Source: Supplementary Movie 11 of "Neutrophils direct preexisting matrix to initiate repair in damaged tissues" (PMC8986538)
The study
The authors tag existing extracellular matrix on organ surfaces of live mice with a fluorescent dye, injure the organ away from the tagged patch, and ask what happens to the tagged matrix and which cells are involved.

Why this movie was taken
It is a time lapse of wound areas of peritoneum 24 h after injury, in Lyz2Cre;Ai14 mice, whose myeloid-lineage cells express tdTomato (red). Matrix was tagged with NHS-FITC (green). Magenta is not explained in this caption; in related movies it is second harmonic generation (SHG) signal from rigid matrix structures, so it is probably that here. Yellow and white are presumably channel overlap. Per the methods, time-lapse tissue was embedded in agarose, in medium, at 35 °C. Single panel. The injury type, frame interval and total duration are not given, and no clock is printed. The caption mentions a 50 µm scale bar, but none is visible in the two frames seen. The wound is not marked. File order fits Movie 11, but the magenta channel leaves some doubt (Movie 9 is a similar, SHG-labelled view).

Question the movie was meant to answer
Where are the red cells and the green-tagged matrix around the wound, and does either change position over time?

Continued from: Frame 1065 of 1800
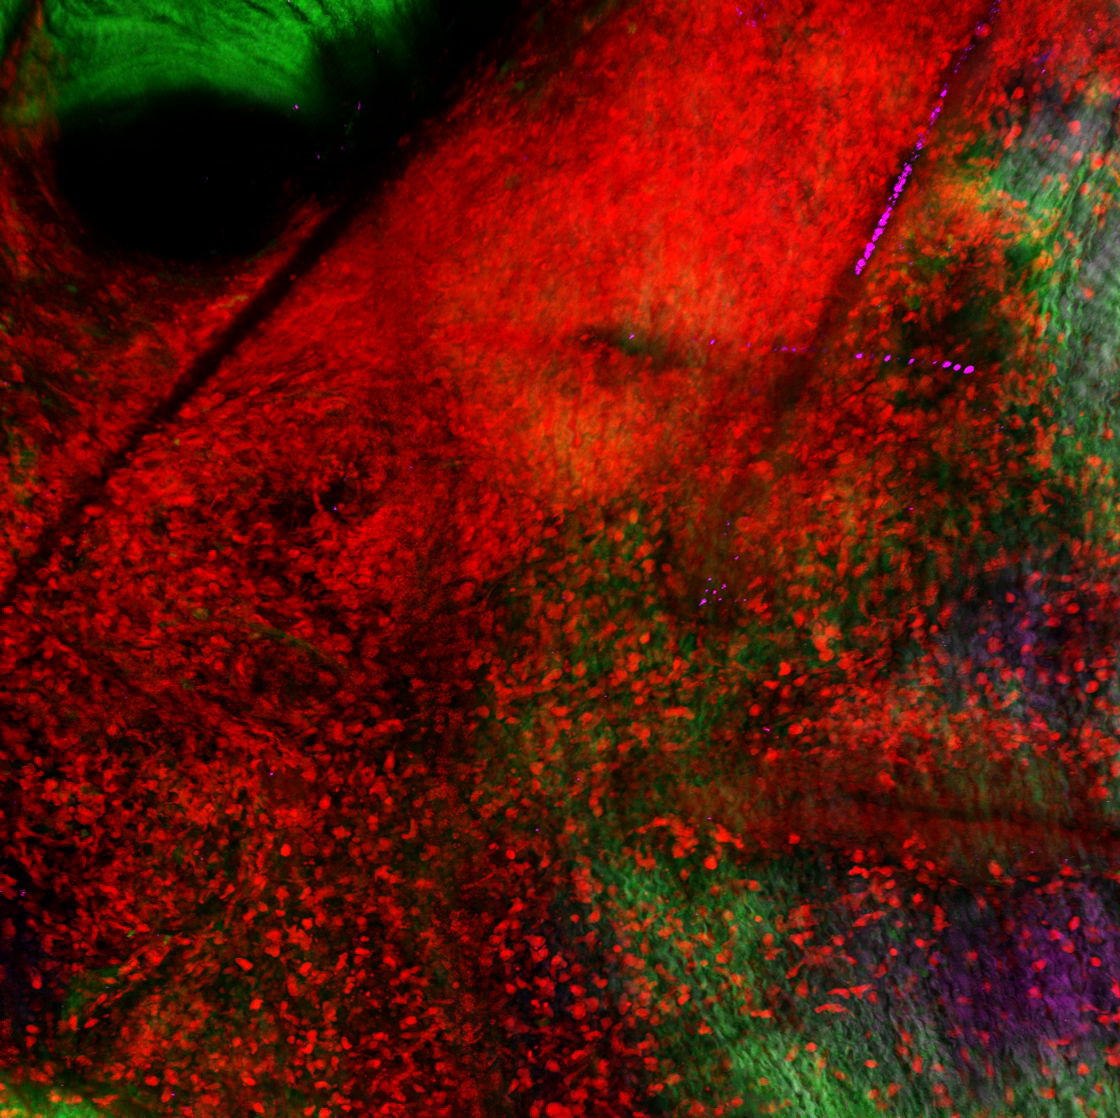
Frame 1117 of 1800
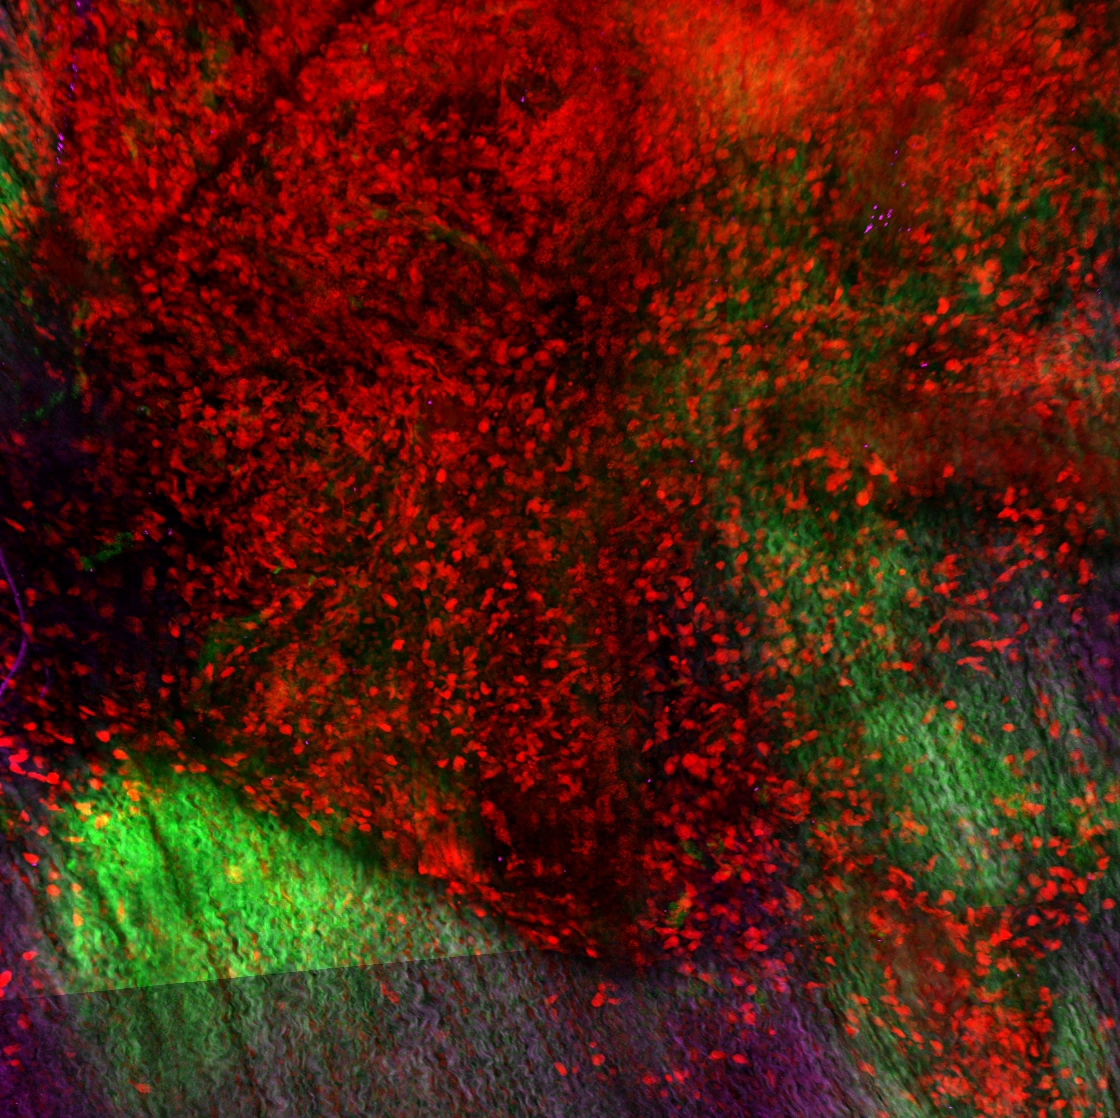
The myeloid cells and tagged matrix keep their arrangement as the view pans across the infiltrate, so migration and matrix transport remain unseen. The dark field now proves to be bordered by tagged matrix on two sides, narrowing where they approach each other, which strengthens it as a wound-bed candidate.

Its two margins differ. On one side, FITC- and SHG-rich tissue fades in gradually among mixed cells. On the other lies the FITC patch met earlier beside the dense mass, with the same internal strands and abrupt border. Its tag and its wavy probable collagen stop together along this oblique edge lined with tdTomato cells, while few cells lie on the patch beyond. SHG also stays near zero in the gaps between cells, so cover by cells explains the loss poorly. Losing both signals together fits a torn or cut edge, though a fold or a step in depth could also do it. The patch's lower brightness step is a tile border, since its fibres continue across it.

Thin, isolated FITC strands lie within the dark field. They could be displaced matrix or remnants left in place; their origin was not recorded here.

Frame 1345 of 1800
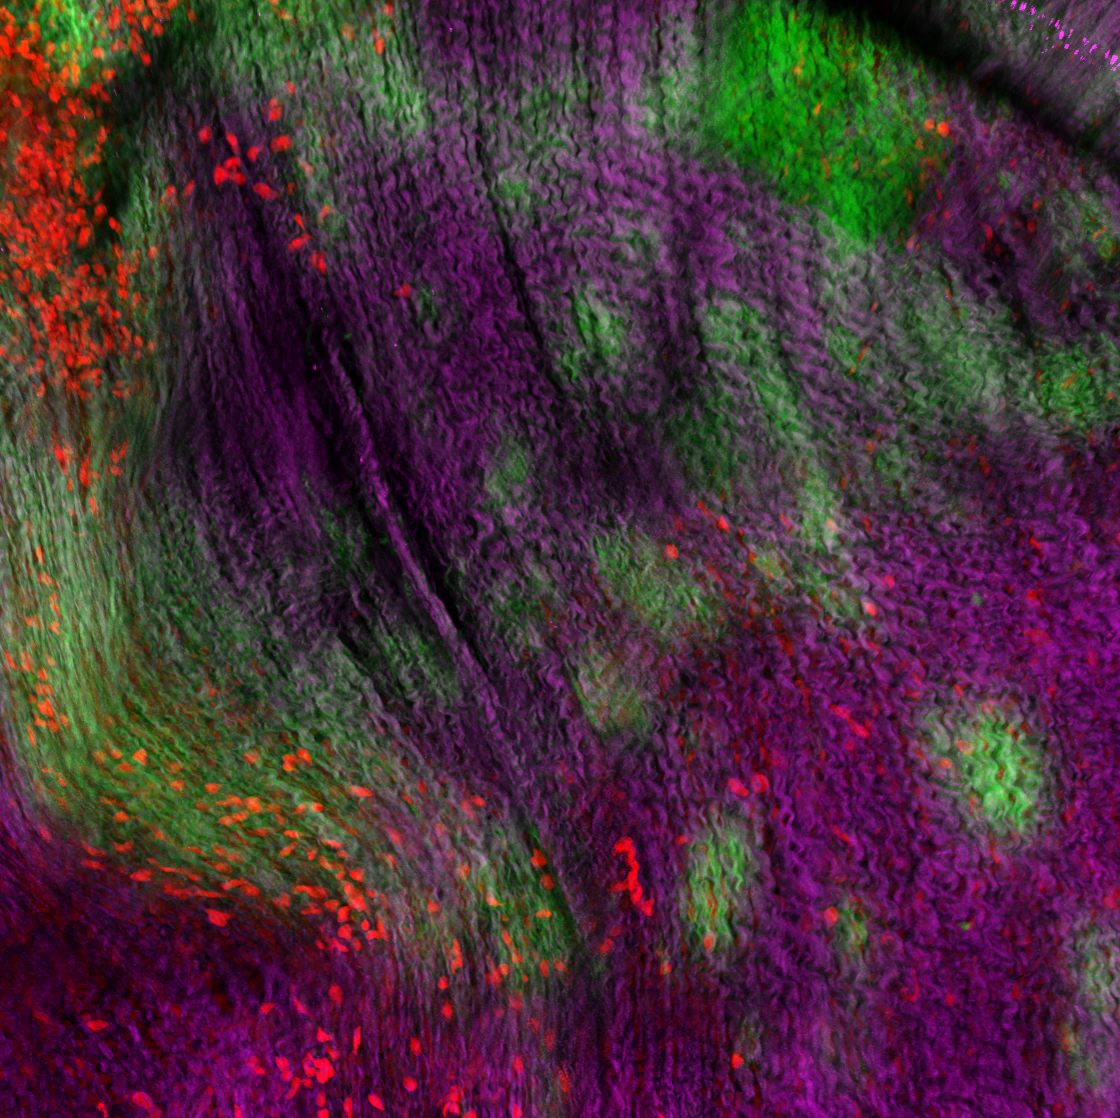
The myeloid cells and tagged matrix keep their arrangement while the view leaves the infiltrate and slows over SHG-rich tissue, so migration and transport remain unseen. The infiltrate narrows into a tongue between FITC-tagged strands, then thins to single cells along a sharply bent FITC band. Many of these cells are elongated along the fibres and gather at the bend's outer edge, so fibres probably guide or confine them.

The band's fibres are straighter than the crimped collagen beyond and converge toward the tongue. That qualifies my earlier slack-matrix reading: tension may be local, and this band is a better candidate for matrix under pull, although a mounting fold could also bend and straighten it.

The soft-edged FITC islands share their neighbours' crimp and hold few tdTomato cells. This favours collagen labelled in place over transported pieces, unless moved matrix has settled onto the fibres. A short curved chain of myeloid cells nearby may follow a small vessel, which is unlabelled.

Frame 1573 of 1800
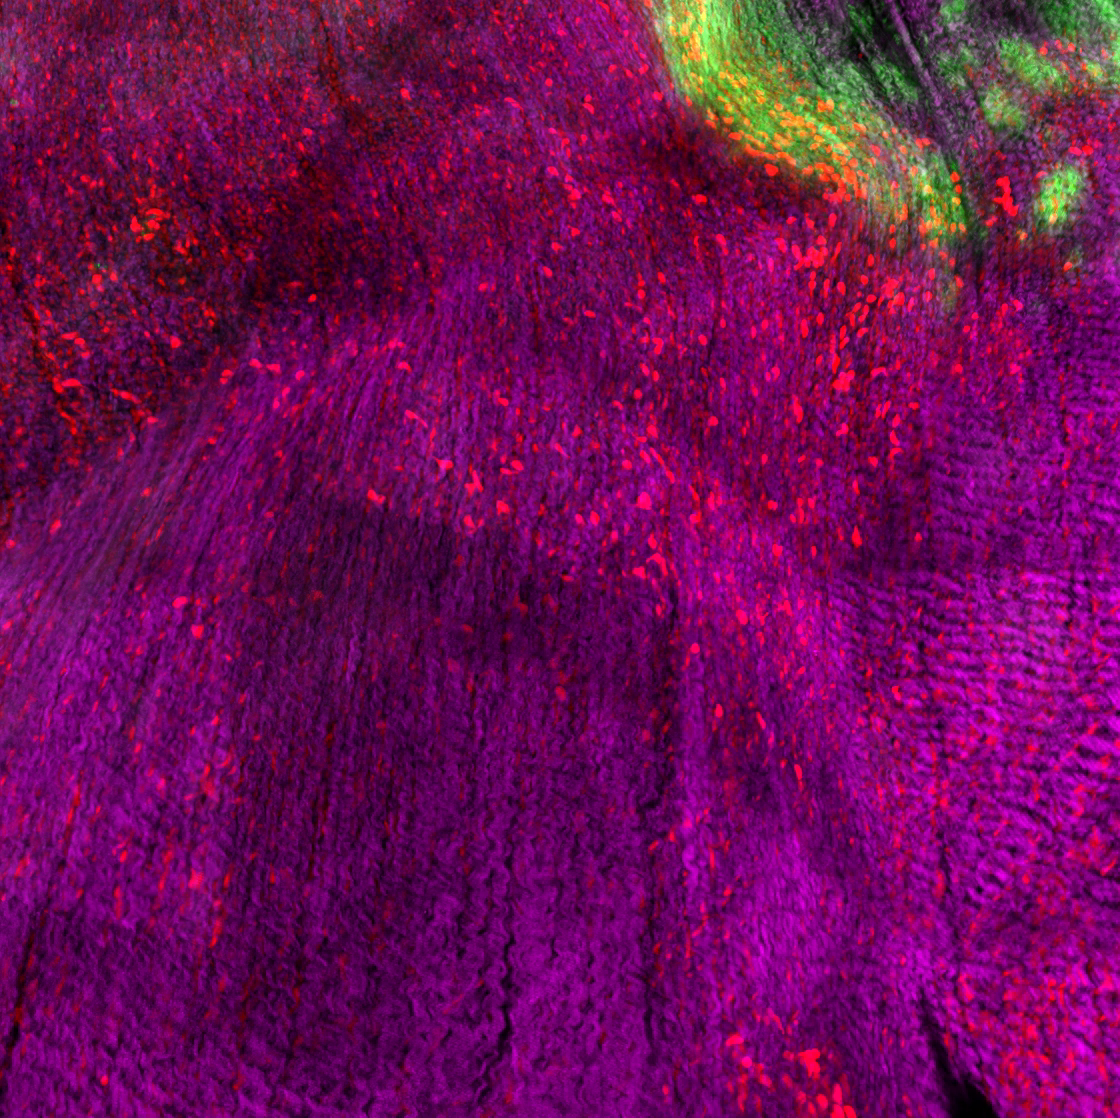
The myeloid cells and tagged matrix keep their arrangement as the view widens and moves past the bent FITC band, so migration and transport remain unseen. Beyond the band, the FITC tag stops sharply while SHG-rich fibres continue. The band may therefore mark the edge of the dye patch, or a lip of tagged matrix folded or drawn over unlabelled collagen, as the dark strip along its outer side might suggest. Its stronger apparent overlap with tdTomato is a display change, not new uptake.

My earlier picture of the infiltrate thinning to single cells along the band was too narrow: tdTomato cells spread diffusely well beyond it, many elongated along the fibres past its tip. Myeloid cells therefore occupy collagen with little or no visible tag, so their presence alone cannot indicate matrix transport. They become sparser over the crimped collagen farther away, as expected with distance from an inflamed focus, but tile borders exaggerate the drop. Other clusters near a dark, tapering gap suggest additional foci.

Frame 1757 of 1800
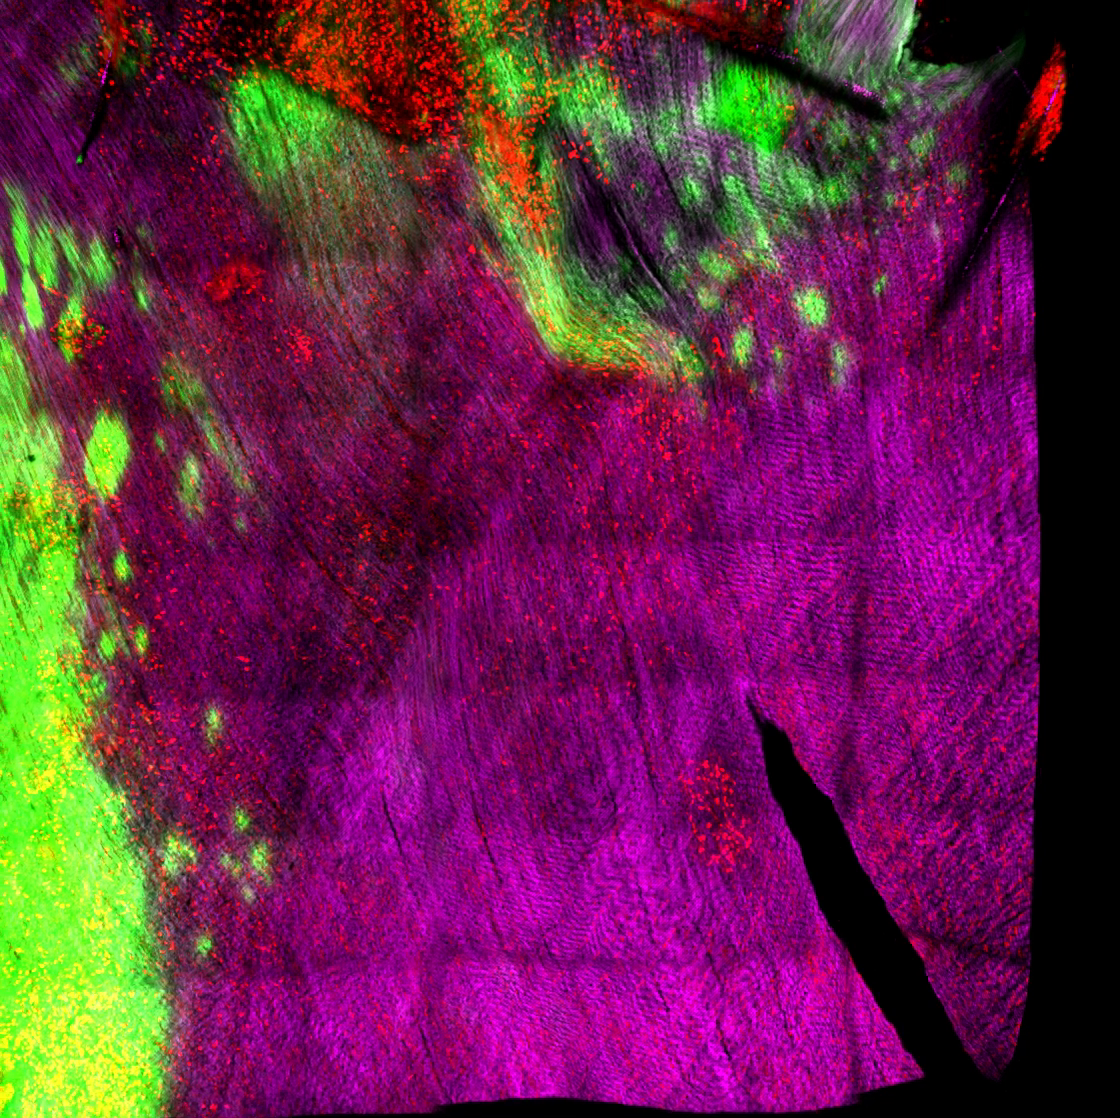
The myeloid cells and tagged matrix keep their arrangement as the view draws back to nearly the whole specimen: the oval cluster, slit and bent FITC band shrink together, so this interval shows neither migration nor matrix transport.

The slit is clearly a real tissue gap running to the edge of the imaged tissue. Its margins are clean, with no myeloid rim, which fits a tear or cut from dissection better than a 24 h wound. The oval cluster beside it is a patch of separate, bright, rounded and elongated cells over weak SHG. It could be a local recruitment site or a resident immune cluster.

The FITC islands fringe the flank sheet and the bent band, while much of the collagen between is untagged. Fragments leaving the sheets could produce this, but so could patchy dye at the label's edge. Myeloid cells occupy both settings.

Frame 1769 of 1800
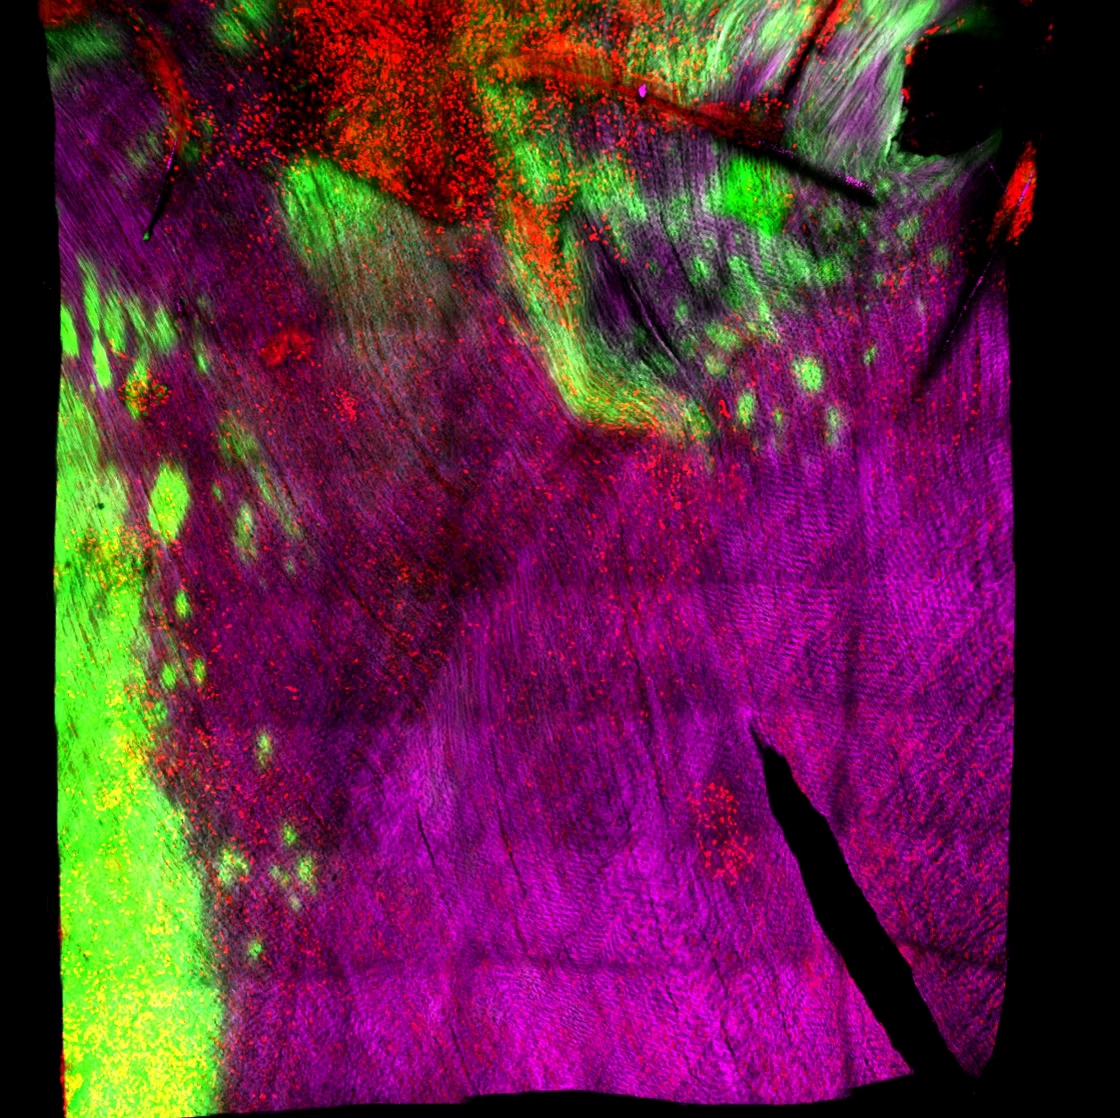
The myeloid cells and tagged matrix keep their arrangement as the view draws back again: the FITC islands along the flank sheet, the oval cluster and the bent band close up together, so migration and matrix transport remain unseen.

The flank sheet's outer limit is back in view, a straight line that also cuts off the SHG-rich tissue above it. That fits the specimen's cut edge or the limit of the scan, not a natural end of the tagged matrix. Its islands therefore lie on the only side we can assess, and cannot show that matrix leaves the sheet toward the infiltrate.

Two diffuse tdTomato-channel bands, one on each side of the dense mass, continue in line with dark lines and show few separate cells. Not every intense red area therefore counts as infiltrate: like the tube-like bands seen close up, these are probably autofluorescent overlying fibres, although adherent cells could contribute. The speckled dense mass itself still reads as packed myeloid cells.

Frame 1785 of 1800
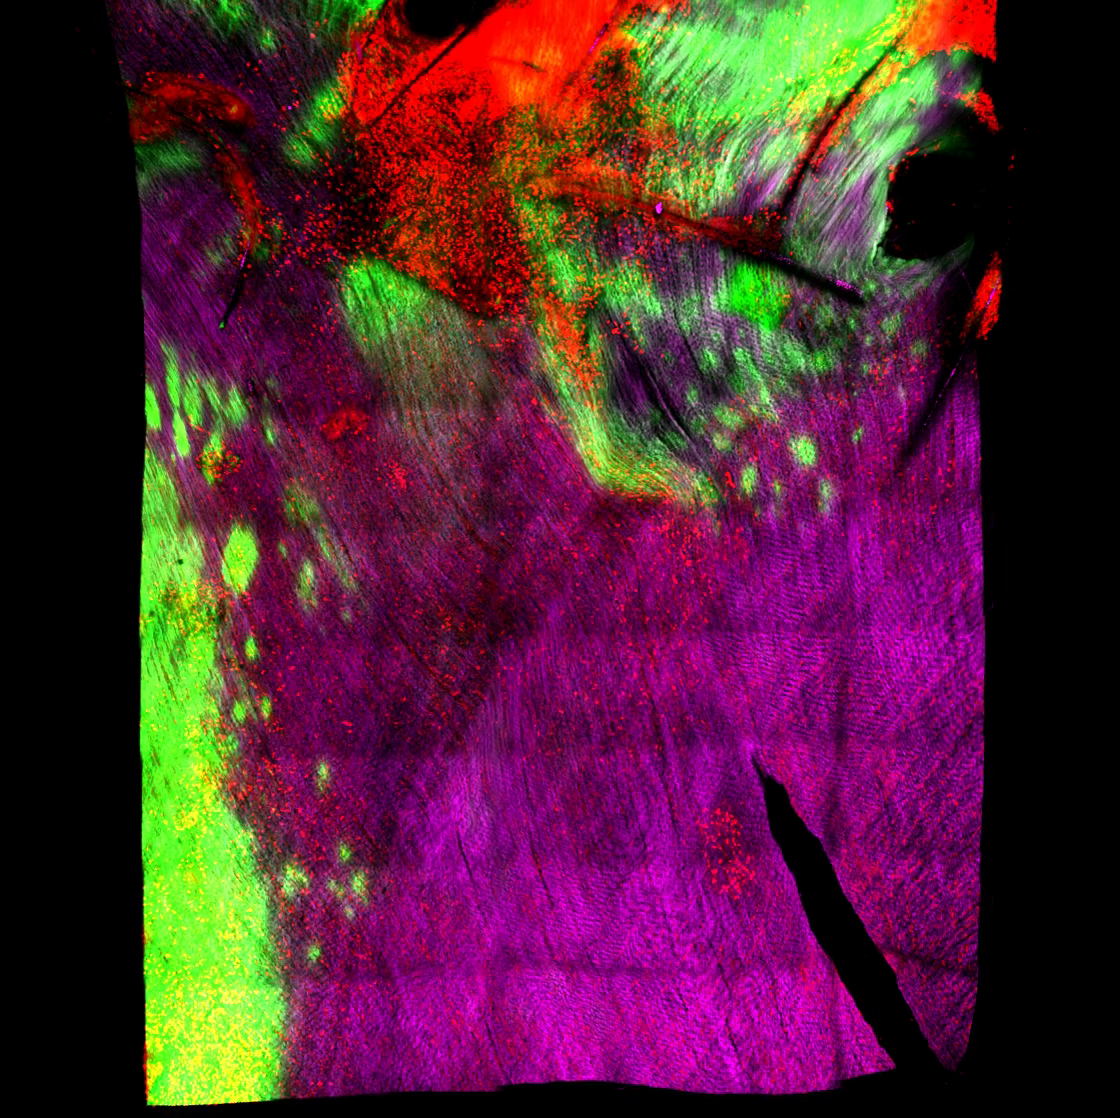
The myeloid cells and tagged matrix keep their arrangement as the view draws back: the FITC islands, bent band, oval cluster and slit close up in nearly equal proportion, so migration and matrix transport remain unseen.

The wider view shows how strongly the myeloid response is concentrated. The speckled mass runs directly into the broad, intense tdTomato sheet, which earlier resolved into packed cells, so they are probably one infiltrate, flanked by FITC-tagged matrix. Away from it, cells thin out over largely untagged, SHG-rich tissue, but many still lie on the distant flank sheet. A single gradient from one focus therefore explains their distribution poorly; a second source is possible.

Near the infiltrate, tagged strands bend around a round, ragged gap with patches of tdTomato signal at its outer rim. Unlike the clean slit, this could be part of the wound, but a hole made or stretched during mounting would also deflect fibres.

